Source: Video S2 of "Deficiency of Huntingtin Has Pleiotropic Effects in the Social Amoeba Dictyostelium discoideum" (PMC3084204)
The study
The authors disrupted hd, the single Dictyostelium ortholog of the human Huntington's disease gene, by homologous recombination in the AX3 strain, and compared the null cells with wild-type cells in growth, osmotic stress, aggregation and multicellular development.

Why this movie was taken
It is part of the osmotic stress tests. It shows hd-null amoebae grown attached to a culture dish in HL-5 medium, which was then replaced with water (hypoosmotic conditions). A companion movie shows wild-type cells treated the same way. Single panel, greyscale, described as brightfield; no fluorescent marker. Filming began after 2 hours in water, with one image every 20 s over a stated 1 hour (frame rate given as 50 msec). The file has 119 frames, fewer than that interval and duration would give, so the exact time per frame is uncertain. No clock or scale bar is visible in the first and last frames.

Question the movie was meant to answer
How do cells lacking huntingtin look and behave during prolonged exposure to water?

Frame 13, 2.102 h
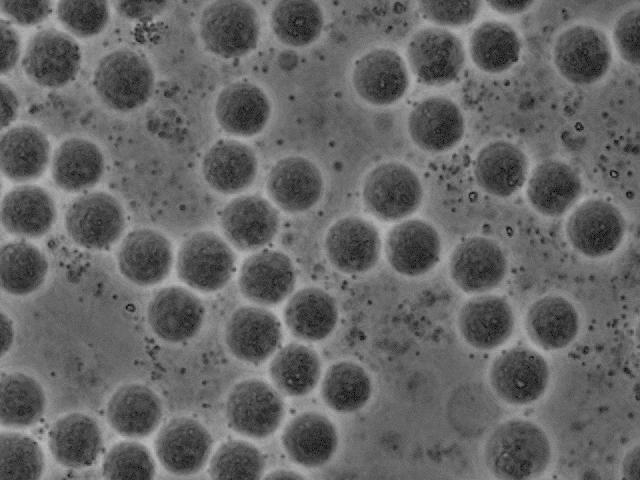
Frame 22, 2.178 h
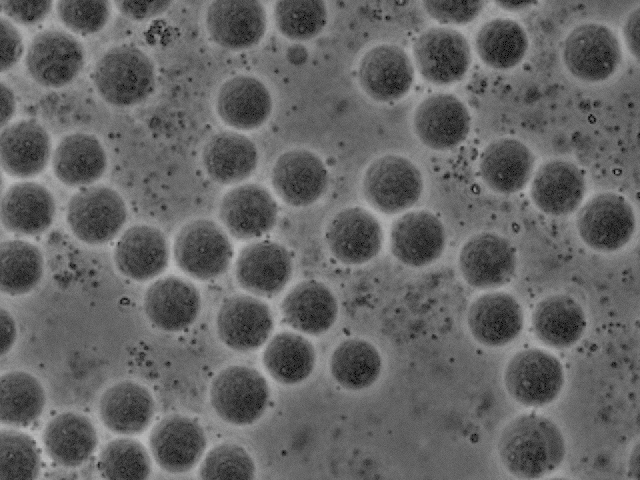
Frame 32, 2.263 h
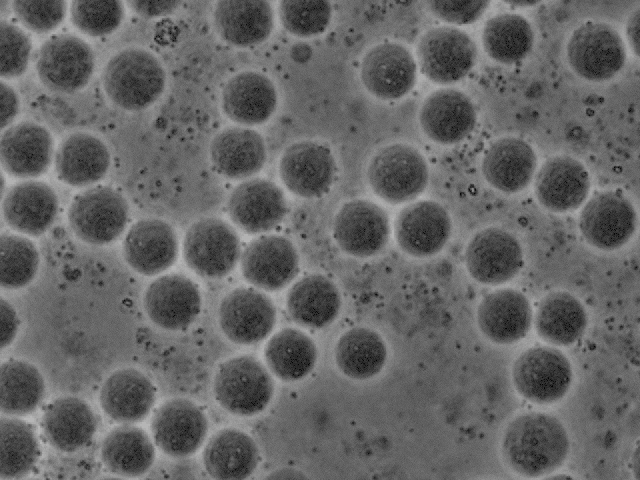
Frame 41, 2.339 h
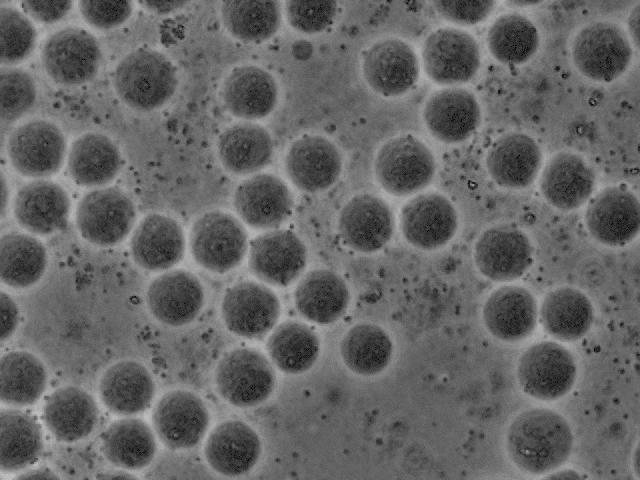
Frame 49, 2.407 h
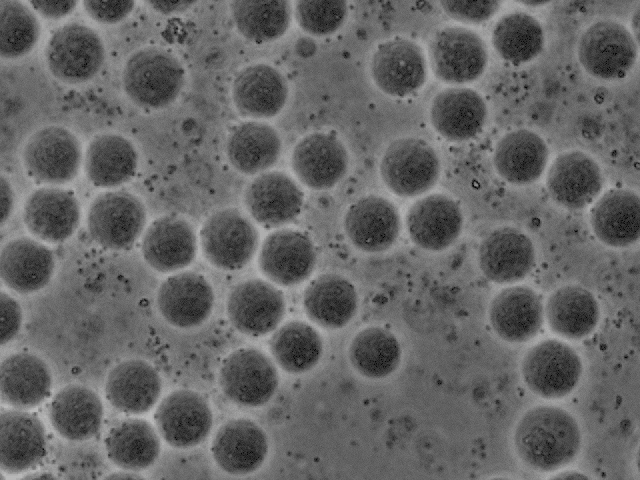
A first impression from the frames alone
Lysis drives neighbours outward in several directions, a displacement that simple release of contents does not obviously explain. Frames: when a cell lyses, its neighbours and loose particles move away on several sides. They mostly stay displaced, and some keep moving for several frames (71-73). Slow ghost-type leaks also move neighbours, not only abrupt ruptures. Established: cell contents are nearly incompressible and already occupy that volume, so release alone adds no net volume; a lasting outward push needs another source. Inference: candidates are a brief pressure-driven jet, swelling of released cytoplasm or nucleic acid gel in water, spreading of denser cytoplasm along the dish, or diffusiophoresis/diffusio-osmosis from salt and metabolites released into nearly ion-free water. The notes explain the shove only as 'outflow'. A physical coupling specific to cells dying in water could matter for adhesion and for group survival.

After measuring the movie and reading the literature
Bursting amoebae push neighbours and debris outward
In 9 of 9 lyses measured in one movie of water-swollen huntingtin-less amoebae, surrounding cells and loose specks moved away from the bursting cell and, where followed, did not come back; what drives the motion is untested.

What is missing comes first. Nothing in this dataset can test the cause: there is one movie with lyses, frames are 20 to 30 seconds apart, and ions, charge and depth are unseen. What follows is a firm observation with an inferred mechanism.

The paper shows that amoebae lacking huntingtin swell into spheres in water, lose their grip on the dish and lyse. It does not mention what lysis does to the neighbours. I tracked the cells around nine lyses, after removing the motion of distant cells. In the first interval all 83 neighbour steps within 160 pixels pointed outward. Mean steps of the nearest ring were 2.7 to 12.6 pixels (cell radius 28), against a maximum of 1.71 in 1443 quiet cell-frames. Loose specks moved outward in all nine as well, 2.6 to 9.6 pixels, against a quiet maximum of 2.1. In all nine the ring was still displaced ten frames later.

The motion is not perfectly radial. Every occupied quadrant moved outward in seven of nine lyses, and sideways motion was sizeable in some. Lyses clustered in time, so a few rings were already moving beforehand and some events are not independent.

The pooled push falls roughly as distance to the power -1.25, though an exponential fits slightly better, and single events range from 0.4 to 1.7. The range, and the motion of specks, argue against a recoiling cell network and against a gel that pushes only what it touches.

Duration splits the events. In four of nine, neighbours moved 5 to 8 pixels in the second interval; in five they moved 1.6 to 3.6. Because motion at this scale stops when its drive stops, a single brief jet does not explain the four. It could explain most of the other five.

The first reader's statement that neighbours are pushed out and stay out is right. The argument that simple release is insufficient is partly supported: the swept area reaches about 2.4 cell footprints in three frames, but a return flow above would be invisible. Flow along surfaces down a chemical gradient remains possible at about 0.3. Against it, G and H had lost their visible contents while neighbours still moved, a free-salt pulse should fade too soon, and the sign is not guaranteed, since in published colloid work salt can drive particles either way.

No wild-type lysis was seen to compare, so nothing here is specific to huntingtin. The claim covers these nine lyses in one movie. Ten searches found no published measurement of the effect; the nearest opened lysis paper gives none in the passages read.

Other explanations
1. Drift or tracking noise: rejected; 9 of 9 events exceed the null maximum for cells and for debris; translation-only SSE 4782 vs 1573. <1%.
2. Brief pressure jet alone: does not explain the 5-8 px second interval in 4 of 9 lyses. For A, B, C, E, I (second interval 1.6-3.6 px) it could be most of the effect, since frames are 20-30 s apart. As the whole explanation ~10%; as a part, open.
3. Recoil of an adhesive cell network: debris moves in 9 of 9. Specks tied to cells by invisible strands are not excluded. ~5%.
4. Swelling nucleic-acid or cytoplasm gel: could push contact neighbours; water taken in offsets the expansion, so specks several radii away should hardly move (inference). No gel edge seen; small dark residue in G. DNase test impossible here. ~10% as the whole explanation.
5. Dense lysate sinking and spreading: by my estimate spreads about one cell radius; far motion should fall more steeply than the measured -1.25. Depth unseen. ~10%.
6. Outflow with recirculation above: not distinguishable from surface-driven flow in a flat movie. ~25%.

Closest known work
Nearest opened on lysis: PMC4834629 (passages), explosive lysis in Pseudomonas biofilms. Same: a bursting cell releases contents among neighbours. Differs: bacteria; the passages give no outward displacement of neighbours.
Nearest opened on mechanism: PMC10893356 (passages), dilute salt expands or compresses a lattice of colloids, the sign set by particle phoresis against wall osmosis. Differs: imposed salt, no cells. PMC9686125 (passages), salt gradients move particles and wall fluid; no lysis.
Abstract only: PMC9933534 (phoresis and wall osmosis in dead-end channels); PMC7262877, PMC5012570 (Dictyostelium contractile-vacuole or osmotic-stress mutants).
Left as new: the measured outward displacement of neighbours and debris around lysing amoebae, its range and persistence. Ten title/abstract searches of open PMC did not find it; that is a limited search and non-open work is not covered.

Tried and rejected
Splice and drift check. Random-site null for cells and for debris. Translation-only and steeper distance laws. Network recoil tested with debris. Per-event direction and exponent: H is a poor fit (exponent 0.4, 2 of 3 quadrants). Ghost darkness against neighbour speed: agrees for F, not for G and H. Close-in debris bins (<75 px) are sparse and partly mismatched, including -5.2 (D) and -20.1 px (F, one speck), so unused. Wild-type dark swollen cell, frames 84-107, shrinks rather than bursts.
Selection: pooled bins omit B, H, I and the distance fit omits H because of edges or close timing; counts use all nine.

